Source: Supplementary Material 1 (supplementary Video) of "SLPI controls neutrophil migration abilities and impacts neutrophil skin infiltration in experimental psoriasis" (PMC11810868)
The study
The authors ask whether SLPI, a serine protease inhibitor that neutrophils contain, affects how neutrophils reach inflamed skin. They compare wild-type (WT) and SLPI knockout (KO) mice with psoriasis-like inflammation, induced by imiquimod cream on the ear.

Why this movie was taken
To follow single neutrophils in ear skin and its blood vessels in living, anaesthetised mice after 2 days of imiquimod, by spinning-disk confocal intravital microscopy. Neutrophils were labelled by intravenous anti-Ly6G (Alexa Fluor 647, shown violet, given 24 h before imaging; eFluor 450 just before). Platelets (anti-CD49b-PE, red) indicate blood flow. Hair follicles are autofluorescent. Per movie, 20 randomly chosen cells were tracked in ImageJ (MTrackJ) until they left view; each path has its own colour. A title card opens the file; later frames include numbered tracks on black, with red outlines the paper does not explain. Recordings lasted 10 min, 750 ms intervals; playback timing is not stated. Scale bar 50 µm.

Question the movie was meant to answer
Where are neutrophils relative to the blood vessel, and how do they move, in WT and SLPI KO mice?

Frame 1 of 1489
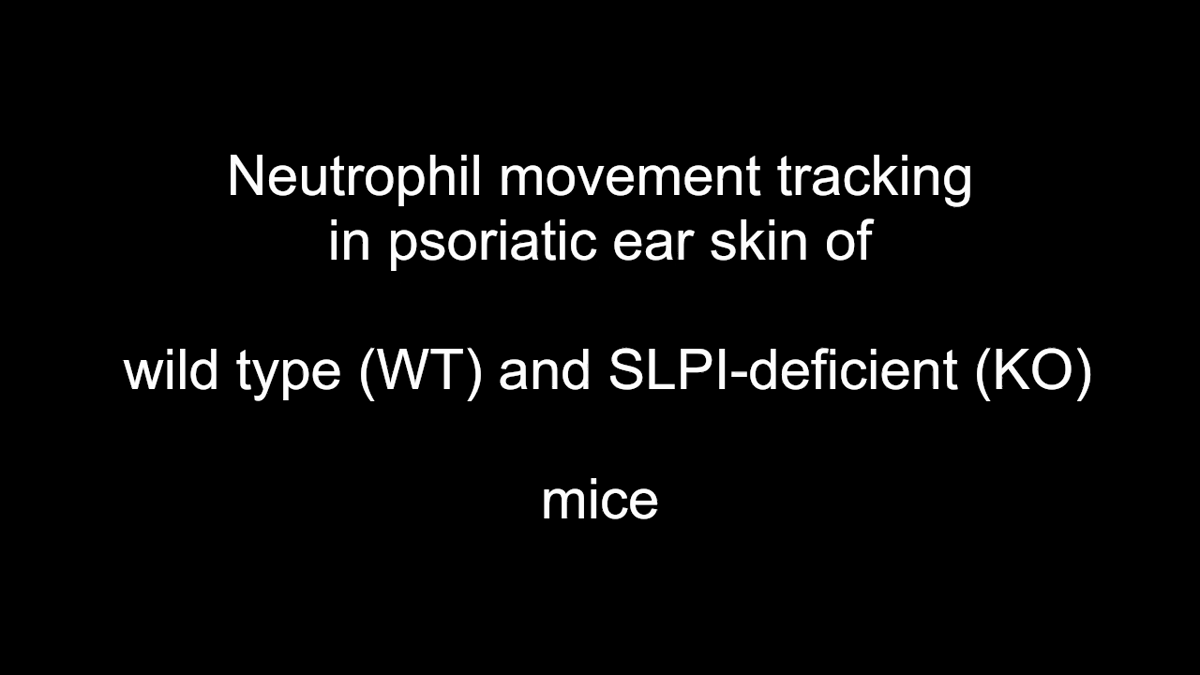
Neutrophils reach inflamed skin by leaving the blood through the walls of small dermal vessels, mostly postcapillary venules. In other inflamed tissues, activated endothelium slows them with selectins, chemokines then switch their β2 integrins to high affinity, and the arrested cells crawl along the wall, cross it and migrate through the matrix. Imiquimod, a TLR7 agonist, starts this recruitment in mouse ear skin, largely through the IL-23/IL-17 axis, which drives keratinocytes to make neutrophil-attracting chemokines.

Neutrophils also carry serine proteases such as elastase and cathepsin G, which can cut adhesion molecules, chemokines and matrix. SLPI restrains these two enzymes and has reported effects on signalling inside cells, so its loss could plausibly change adhesion, crossing or interstitial crawling, in either direction. The comparison of WT with KO mice tests this by asking whether Ly6G-labelled neutrophils flow past, stick to the wall or roam the tissue, with CD49b-labelled platelets marking the perfused lumen. Because the antibody enters through the blood, a labelled cell outside a vessel could have been tagged before it left.

The opening card names only the two genotypes and the psoriatic ear skin; no cells or vessels are visible yet, so the state of the tissue and any genotype difference remain open.

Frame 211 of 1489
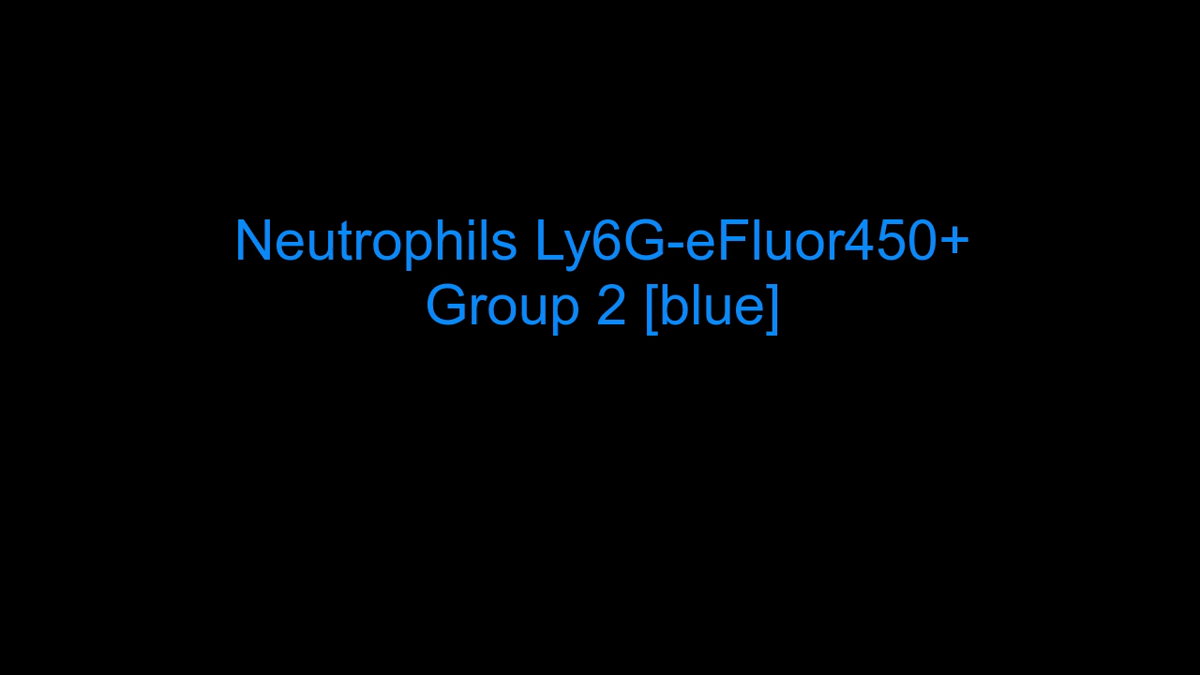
No cells or vessels are visible yet, but the cards now split the neutrophils into two groups by when blood-borne antibody reached them, Ly6G-AF647 24 h before imaging and Ly6G-eFluor 450 just before. This works because neutrophils stay in mouse blood for only hours. Many cells tagged a day earlier should have left the circulation, some into the inflamed skin, while the late antibody should mainly mark cells still in the blood or on the vessel wall. This refines the earlier caveat: AF647 alone outside a vessel would suggest a cell that left earlier, and eFluor 450 a cell recently exposed to blood.

The split is probably imperfect. Lingering first antibody could tag neutrophils newly released from marrow or mask Ly6G from the second, and inflamed venules may leak late antibody into the dermis. Position relative to the platelet-marked lumen is therefore still needed, and any effect of SLPI loss remains untested.

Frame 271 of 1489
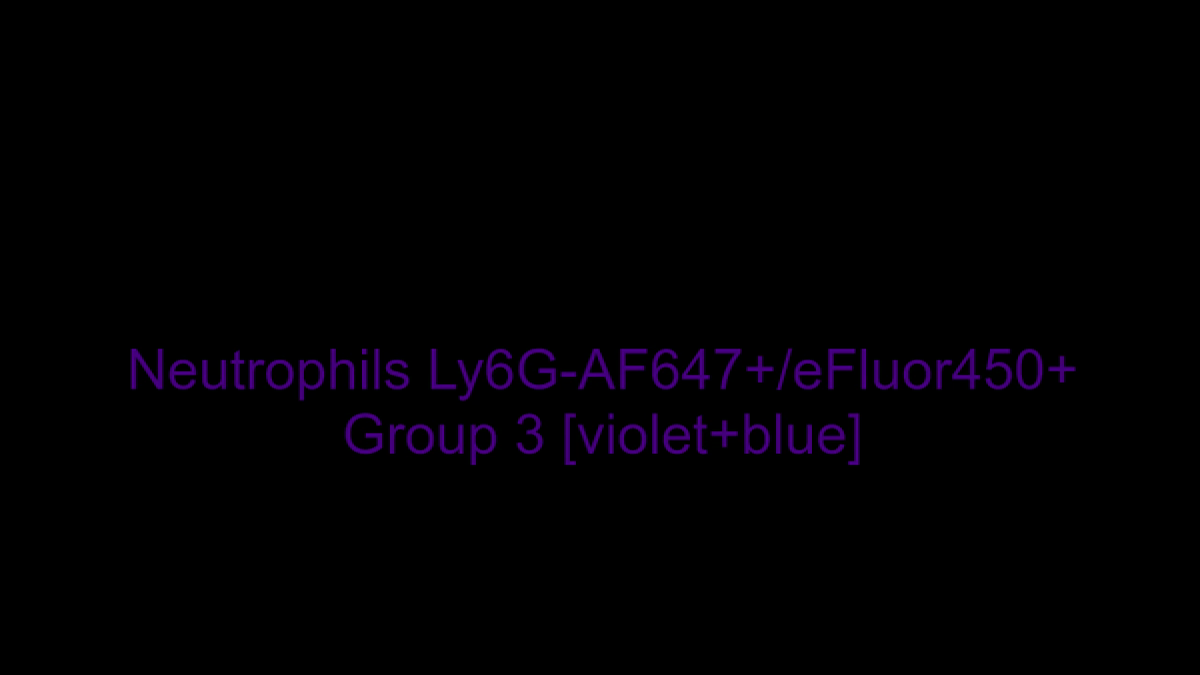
The cards now define a third neutrophil population, carrying both Ly6G-AF647 and Ly6G-eFluor 450, so the two-group split in my last note should be three. No tissue is shown yet.

The simplest reading is a neutrophil that met the first antibody a day earlier and was still within reach of blood when the second arrived. It may have stayed in circulation, lingered on a vessel wall, or been tagged in the marrow, where injected antibody can enter through the sinusoids, and released later. Two other routes would blur this: leftover AF647 antibody tagging newer cells, or eFluor 450 antibody leaking into the dermis and tagging neutrophils already there.

Double labelling also needs Ly6G left free by the first antibody, or fresh Ly6G brought to the surface. Both labels therefore record exposure history, not location, and any SLPI effect is still unseen.

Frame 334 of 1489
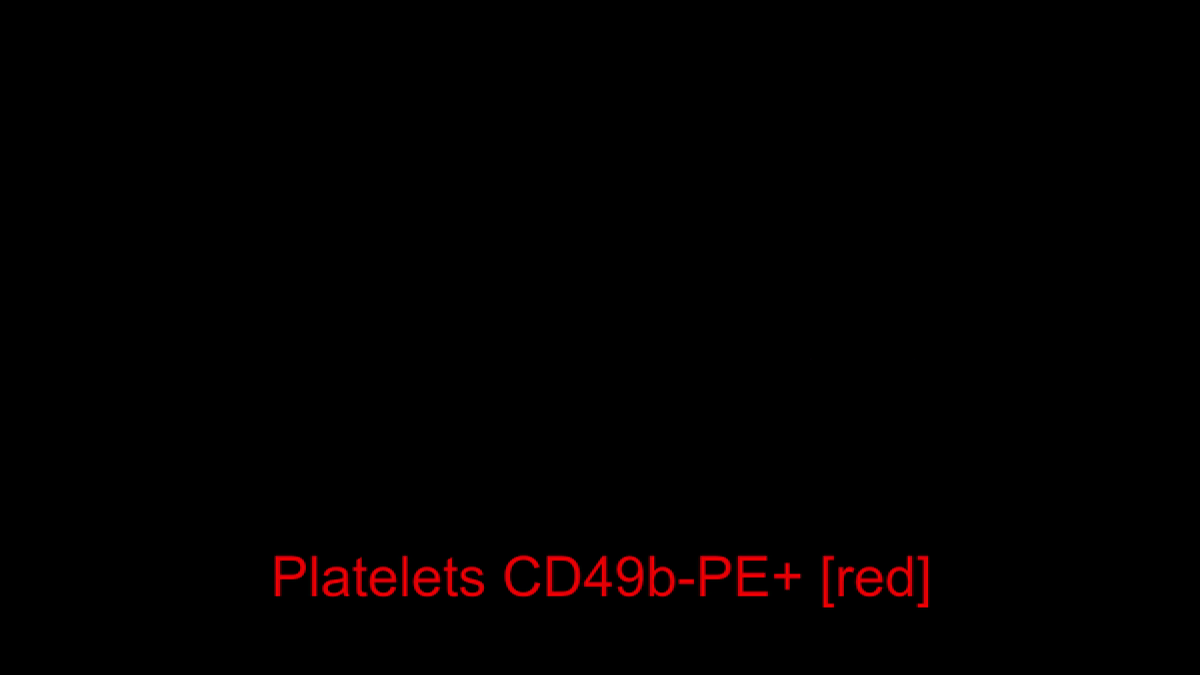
Platelets are now introduced as the marker of flowing blood, which supplies the position reference the antibody-timing groups lack; still only a caption, with no tissue shown. CD49b is the α2 chain of the collagen-binding integrin α2β1. Mouse platelets carry it and number roughly a million per microlitre, so they should fill a perfused lumen while mostly staying inside it. A neutrophil among moving platelets would then be intravascular, one at their edge possibly on the wall, and one well away probably in the dermis.

The label shows flow rather than the endothelium itself, so an unperfused vessel could be missed and a cell crossing the wall is hard to place. CD49b also occurs on NK cells and has been reported on emigrated neutrophils, so signal outside vessels need not be platelets. Platelets that stop moving could mean wall adhesion, neutrophil–platelet binding through P-selectin and PSGL-1, or stalled flow.

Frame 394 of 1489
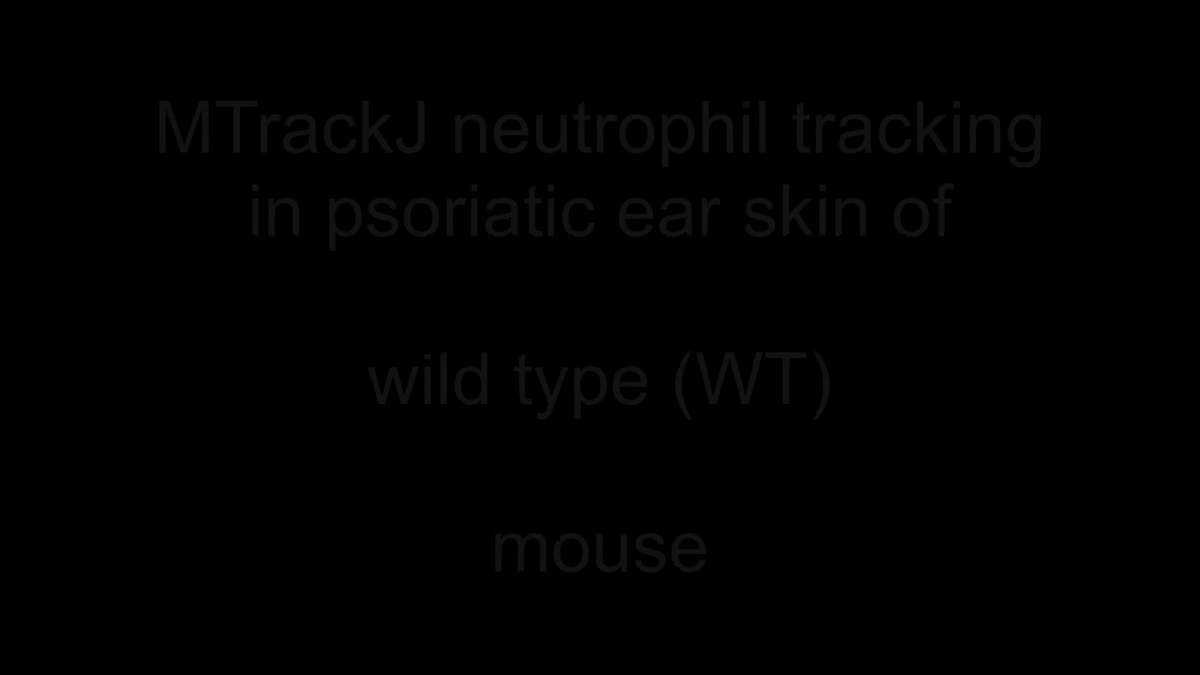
The wild-type mouse comes first, so its neutrophils, with SLPI present, will set the baseline for recruitment to imiquimod-inflamed skin. Only the card naming the genotype and the tracking is visible so far, with no cells or vessels.

Track speed should help separate the stages of recruitment. In other inflamed venules, free-flowing neutrophils travel at hundreds of micrometres per second or more, so at 750 ms intervals they would appear once or twice, if at all. Rolling cells move at roughly micrometres to tens of micrometres per second, while crawling on the wall or through the dermis is usually about 5–15 µm per minute. The tracks will therefore probably favour slow or adherent cells. Since wall crawling and dermal migration overlap in speed, a path still has to be placed against the platelet-marked lumen. One animal's tracks cannot show an SLPI effect without the KO comparison.

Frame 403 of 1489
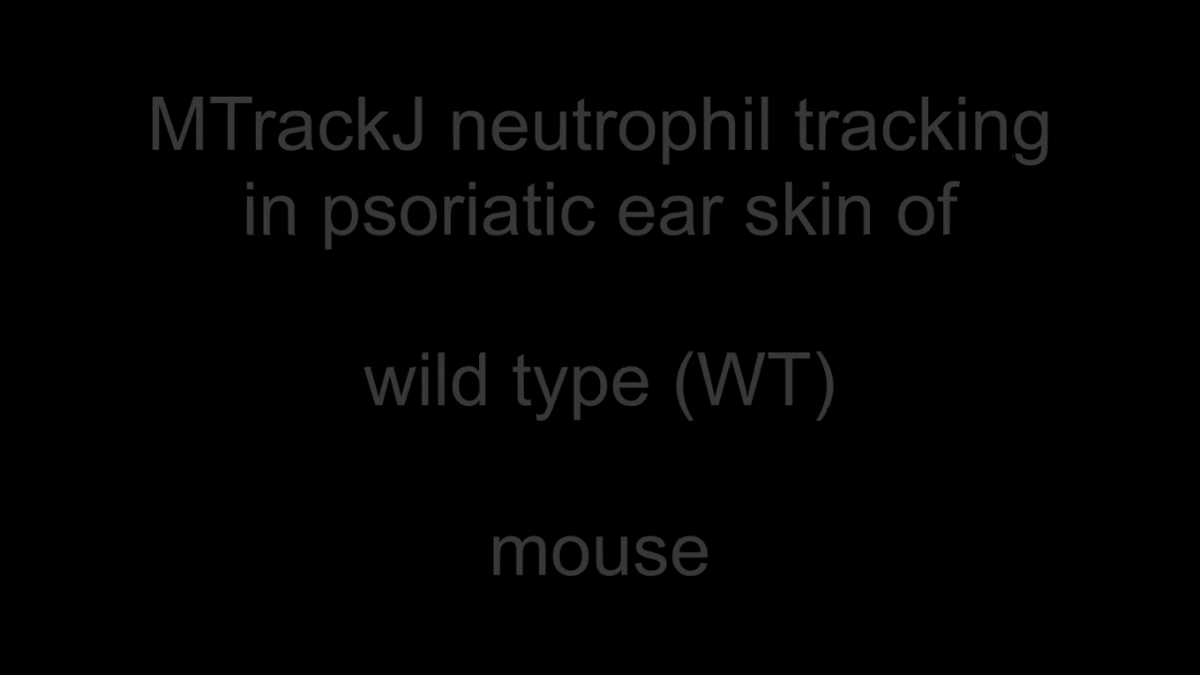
The wild-type neutrophils are still out of sight: the same card naming the genotype and the tracking has only become easier to read, so nothing can be said yet about where these cells sit or how they move in the inflamed ear skin.

One point matters for reading the baseline when it comes. Each cell is followed only until it leaves view, so a neutrophil carried by blood or moving steadily along a vessel would give a short-lived track, while one arrested on the wall or wandering locally in the dermis could be followed for much longer. How long a track lasts will therefore partly reflect how the cell moves, and a long-lasting track need not mean a cell that travelled far.

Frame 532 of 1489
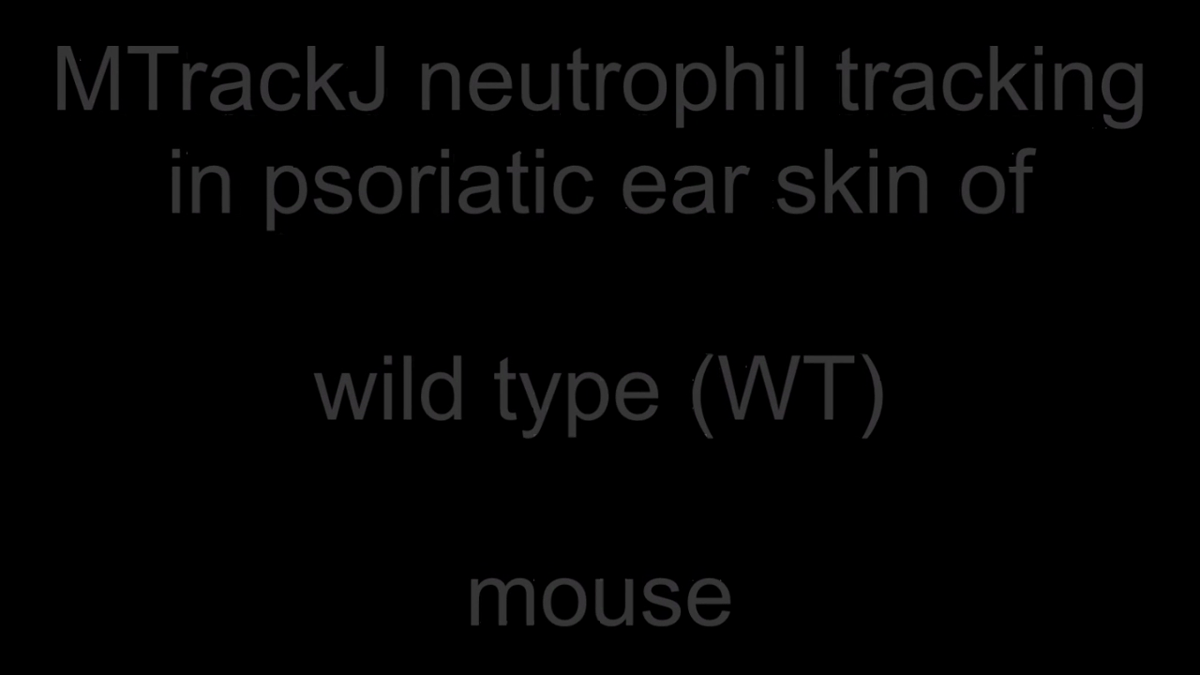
The wild-type neutrophils have still not been shown: only the genotype card came and went over this interval, so it adds no evidence about where these cells sit, how they move or what SLPI does.

Once the tissue appears, the shape of each path may help where speed cannot. A neutrophil crawling on a venule wall is confined to that surface, so its path should follow the vessel's course, with or against the flow. One in the dermis can turn through the matrix in any direction, often toward a chemokine source or other neutrophils. A path running beside a vessel would stay ambiguous, because in other inflamed tissues neutrophils also crawl along pericytes just outside the endothelium.

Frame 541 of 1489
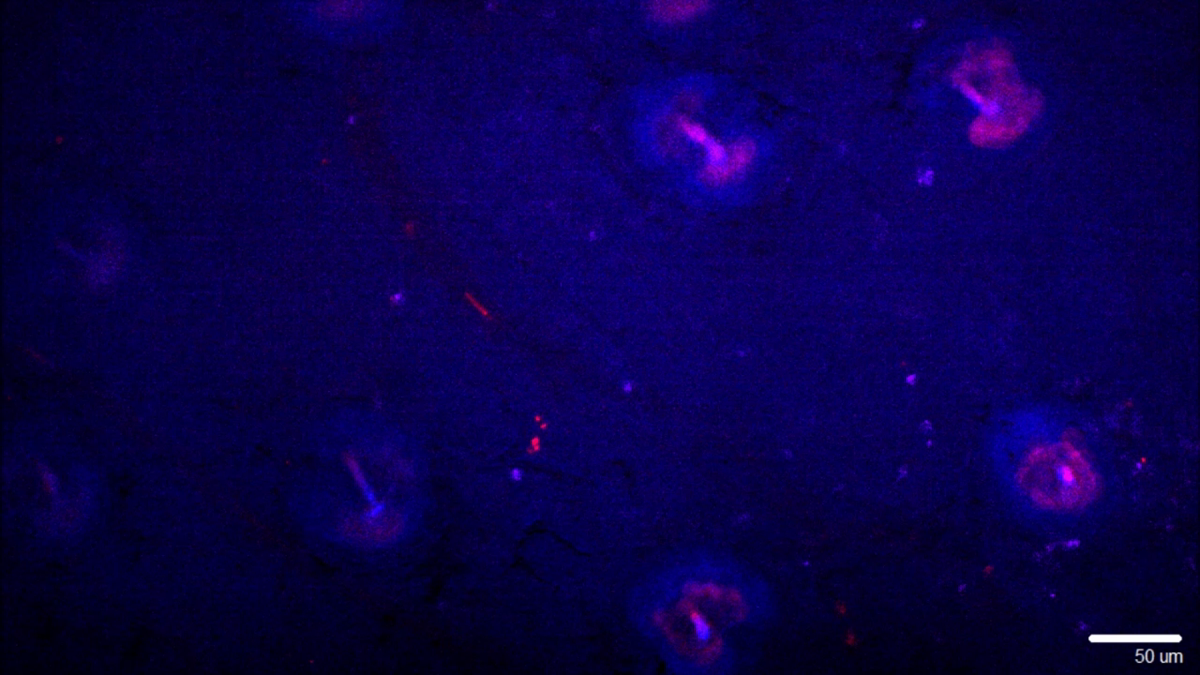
In the wild-type ear, most Ly6G-AF647-positive neutrophils appear to be already in the tissue, scattered singly rather than lined up along a vessel. They are about 7–10 µm across, as expected for neutrophils, and several sit tens of micrometres from the only evident path of flow. There, a platelet is drawn into a streak about 18 µm long, along a faint diagonal band that is probably a perfused venule or capillary. A platelet smeared within one 750 ms interval must move at least about 24 µm/s, far faster than crawling neutrophils. One neutrophil lies near this band's projected course and could be on its wall or just outside.

More neutrophils, some elongated, gather beside one follicle, perhaps because follicular keratinocytes release chemokines, though the large follicle signals themselves are autofluorescence. A nearby clump of CD49b signal could be adherent platelets. The late eFluor 450 label is hard to separate from diffuse tissue background, and movement cannot yet be judged.

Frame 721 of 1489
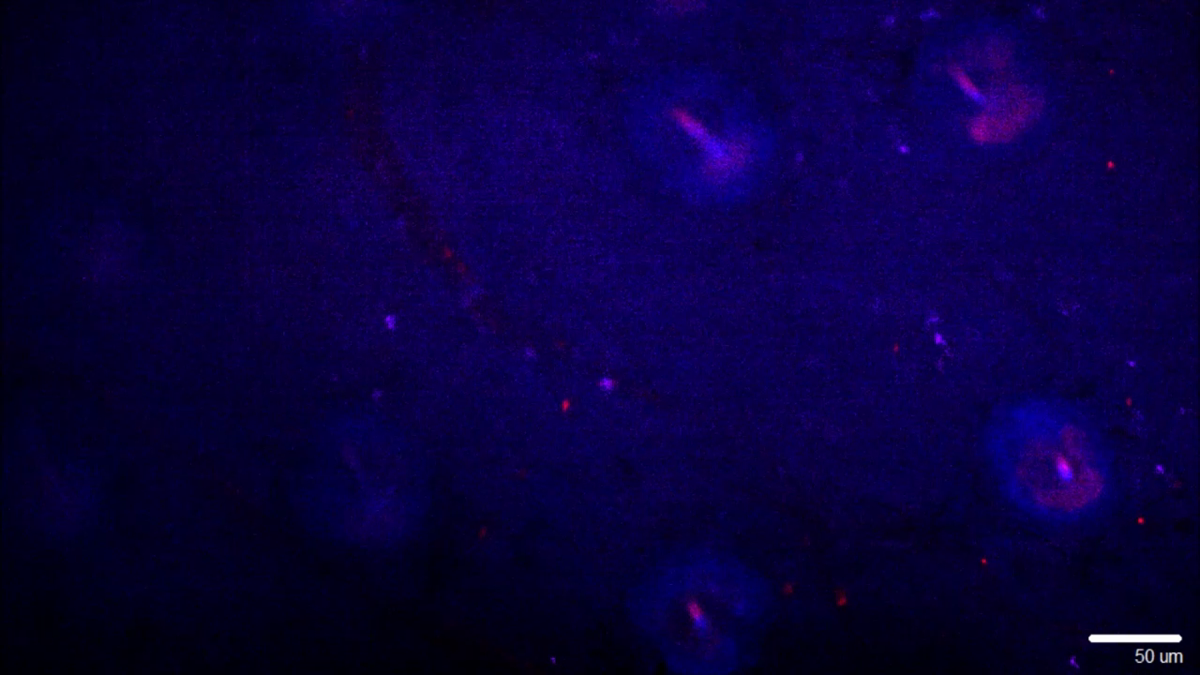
Wild-type neutrophils are moving in and along perfused vessels as well as in the dermis. Platelets now outline a curved band, probably a venule, confirming the flow path suspected earlier, and also line thin branches opening onto it. From about a fifth of the way through the interval, faint Ly6G-AF647 neutrophils appear at successive positions down this band and some pause there, which fits passage broken by holds on the wall.

The brighter neutrophil beside the vessel climbed about 25 µm toward the venule, then turned back past its start. Platelets pass through a branch along the same line, so it may be crawling on that branch's wall, or just outside it, rather than roaming freely. Its slow reversal argues against carriage by blood.

A second neutrophil crept about 25 µm up another branch to the CD49b clump, was joined there by a third, and one of them then moved onto the venule's edge. The clump loosened and drifted about 40 µm along that edge, as loosely held platelets might, sometimes touching neutrophils but without a lasting bond. Neutrophils beside the lower follicle thinned out, but the follicles lost contrast meanwhile, so focal change could explain it.

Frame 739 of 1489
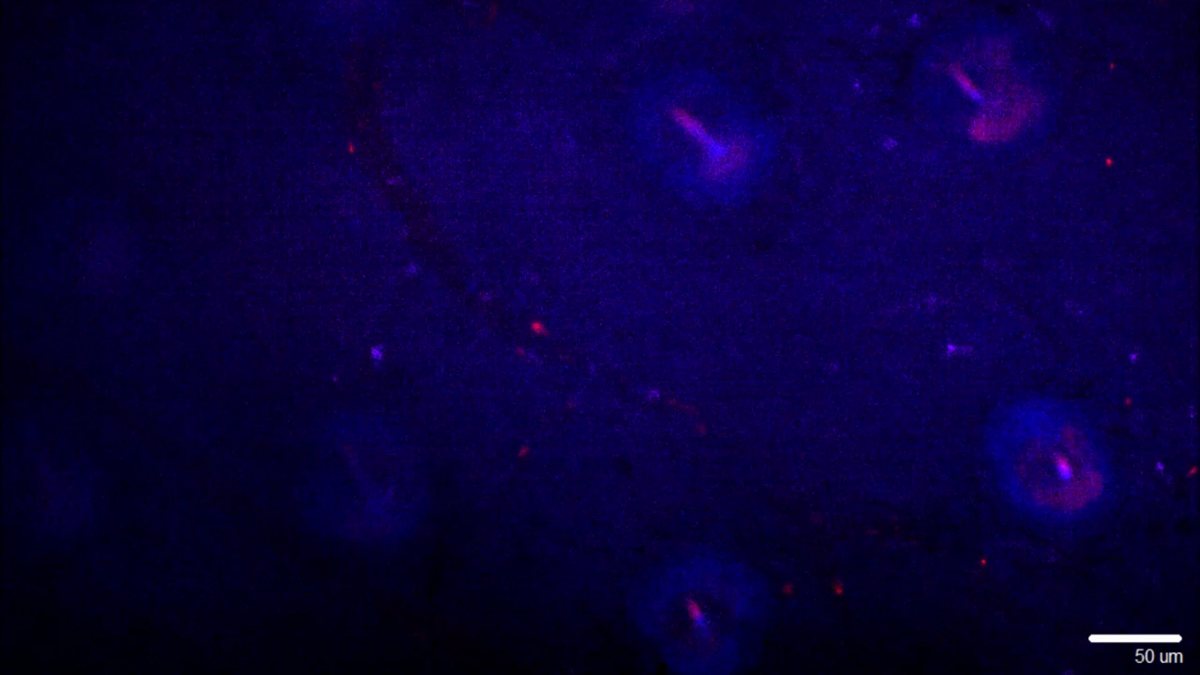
Wild-type neutrophils are held at the venule while others pass or crawl. Several faint Ly6G-AF647-positive cells sit along the platelet-marked vessel, and at least one hardly shifts as platelets turn over around it, so it is probably integrin-arrested or just outside the endothelium.

A brighter neutrophil, probably the one that reached the venule's edge from the branch with the CD49b clump, follows the vessel's lower course first one way, then back and beyond its start, ending about 25 µm away. Such a reversal along the vessel's axis rules out simple carriage by steady flow. It fits crawling on the wall or along pericytes, or loose tethering where branch and venule flows meet. The neutrophil beside the vessel moves farther from the venule along the course of the thin branch, consistent with crawling in or on that branch.

Platelets pass in bursts, and one loose group seems to advance along the vessel toward the reversing cell, though different platelets could give that impression. Brief platelet–neutrophil proximity shows no lasting attachment.

